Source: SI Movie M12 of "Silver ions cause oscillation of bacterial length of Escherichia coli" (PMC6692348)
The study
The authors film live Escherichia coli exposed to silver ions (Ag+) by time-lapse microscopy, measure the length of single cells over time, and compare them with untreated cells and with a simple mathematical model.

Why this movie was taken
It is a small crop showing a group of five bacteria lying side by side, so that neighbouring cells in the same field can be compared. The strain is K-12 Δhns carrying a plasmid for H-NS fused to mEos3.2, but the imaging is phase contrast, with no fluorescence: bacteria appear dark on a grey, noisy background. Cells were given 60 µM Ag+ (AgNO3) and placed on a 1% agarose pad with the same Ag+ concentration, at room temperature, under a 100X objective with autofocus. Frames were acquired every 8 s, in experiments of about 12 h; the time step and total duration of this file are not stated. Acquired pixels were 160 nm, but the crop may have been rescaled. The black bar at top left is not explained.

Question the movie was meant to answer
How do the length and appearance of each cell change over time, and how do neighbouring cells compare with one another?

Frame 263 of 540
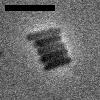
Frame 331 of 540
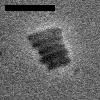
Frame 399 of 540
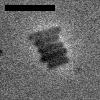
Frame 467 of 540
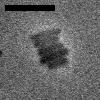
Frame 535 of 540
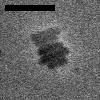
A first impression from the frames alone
Rods shorten lengthwise by a sixth to a quarter while keeping a rod outline. Frames: the long and last cells end about a quarter shorter and the second about a sixth shorter, mostly after frame 205, with no division or visible burst, while the third cell changes by only a few per cent. Background: silver is expected to stop growth, but arrest alone would leave length constant. Established: a turgid wall is elastically stretched and recoils when turgor falls. Inference: a loss this large may need more than simple recoil, for example plasmolysis that pulls cytoplasm away from the poles, or wall remodelling, so the shrinking object may be the cytoplasm rather than the wall.

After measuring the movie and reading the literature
Silver-treated bacteria shorten by about a fifth
In a row of five E. coli in silver, three cells end about a fifth shorter and turn paler while a touching neighbour lengthens; the shortening is real and already reported by the authors, but its cause is untested.

Not tested here: membrane permeability, a wall label and an osmotic control. The cause of the shortening therefore stays open.

Seen: in a row of five E. coli in silver, three end about a fifth shorter. A joint fit of five rods gives losses of 20%, 19% and 19% for the long, second and last cells, 7% for the third, and a gain of 22% for the fourth, which the first reader missed. Opposite changes in touching cells argue against drift or focus, and synthetic cells of fixed length given the late contrast and blur return their true length. Two simpler measurements failed in this crowded group.

Shortening repeats in M8 and M9, chosen by the authors as shrinkers, and not in one untreated cell. In the parent field M2, two of seven hand-picked cells shorten by 14-15%, four stay within 4% and one grows.

The three shrinking cells in this movie also fade, by 45%, 42% and 27%, beginning within about 30 frames of their shortening. A cytoplasm that only lost water should darken, so this leans against plain plasmolysis and toward loss of contents. The link is not strict. The fourth cell fades by 22% while it lengthens, cell 2 was fading while it still lengthened, and one M2 shrinker fades by only 5%. M8 and M9 cannot help, because their interiors are clipped to black early and late.

The first reader thought the loss too large for simple recoil. That is not shown: removing turgor gives about 9.6% wall strain and detergent lysis contracts cells further. Turgor loss with some leakage is my preferred reading at about even odds; plasmolysis and slow wall remodelling remain open.

The source paper already reports and plots silver shrinkage, in about 31% of cells and often step-wise. It calls this movie unsynchronised oscillation, which does not describe the three cells that end short. I found no mention of fading or turgor there. Shrinkage timed to permeabilisation is known for antimicrobial peptides.

So the observation is confirmed and the phenomenon is in the source paper. What is left is a small lead, fading with shortening in three of three shrinkers of one movie, which a permeability dye with a wall label under the same silver dose would settle.

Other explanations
1. Plasmolysis (cytoplasm retracts from an intact wall), about 20%. Against: water loss alone should darken the body, yet the three M12 cells fade; no dark remnant where cell 1's pole was (1.13-1.21 against 1.09-1.12 beyond). For: an empty wall may be invisible, and the weakly fading M2 shrinker fits it better than leakage.
2. Wall remodelling or another slow contraction, about 20%. For: shortening lasts long after the first step in M8, M9 and cells 1 and 5. Against: slow outer-membrane failure would look the same.
3. Optics (focus, threshold, tilt of a pole), about 5%. Against: sham test; a lengthening neighbour in the same frames; 4 of 7 M2 cells within 4%. Tilt of the long cell was not tested.
4. Reversible oscillation, as the source labels this movie, about 5% for the three shrinkers: no return by the end.

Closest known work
PMC6692348 (source, opened) is nearest: same agent and dose, shrinkage of similar size. Left as new: only that three shrinking cells in M12 also fade, and that a touching cell lengthens.
PMC5509375 (passages opened): LL-37 on single E. coli; shrinkage coincides with outer- and then inner-membrane permeabilisation. Different agent, minutes not hours, with dyes.
PMC8880245 (passages opened): tabulates shrinkage timed to permeabilisation for LL-37, cecropin A and melittin.
PMC8418109 (passages opened): turgor removal and detergent lysis contract the E. coli wall; no silver.
PMC3869158 (passages opened): some cells leak protein yet stay phase dark; no silver.
PMC6089221 (id from memory): not in the open collection.

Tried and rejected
Fixed-axis half-maximum profiles drifted onto grooves between cells; an unconstrained joint fit was degenerate. Fade- or blur-driven shortening: sham, rejected. Constant outline volume in cells 1 and 5: not relied on, packed widths unstable, and M8 and M9 end slightly narrower. Fading in M8 and M9 as support: withdrawn because of clipping. Automatic M2 survey: most of its 11 candidates were debris, so its correlation (-0.25, p = 0.52) is neither support nor refutation; it was replaced by hand-picked cells. In a check the contrast of cell b is pinned at the fit limit and unusable, and that of c, which divides, touches the limit. Other silver crops (M4-M7) could not be opened after the five-movie limit.

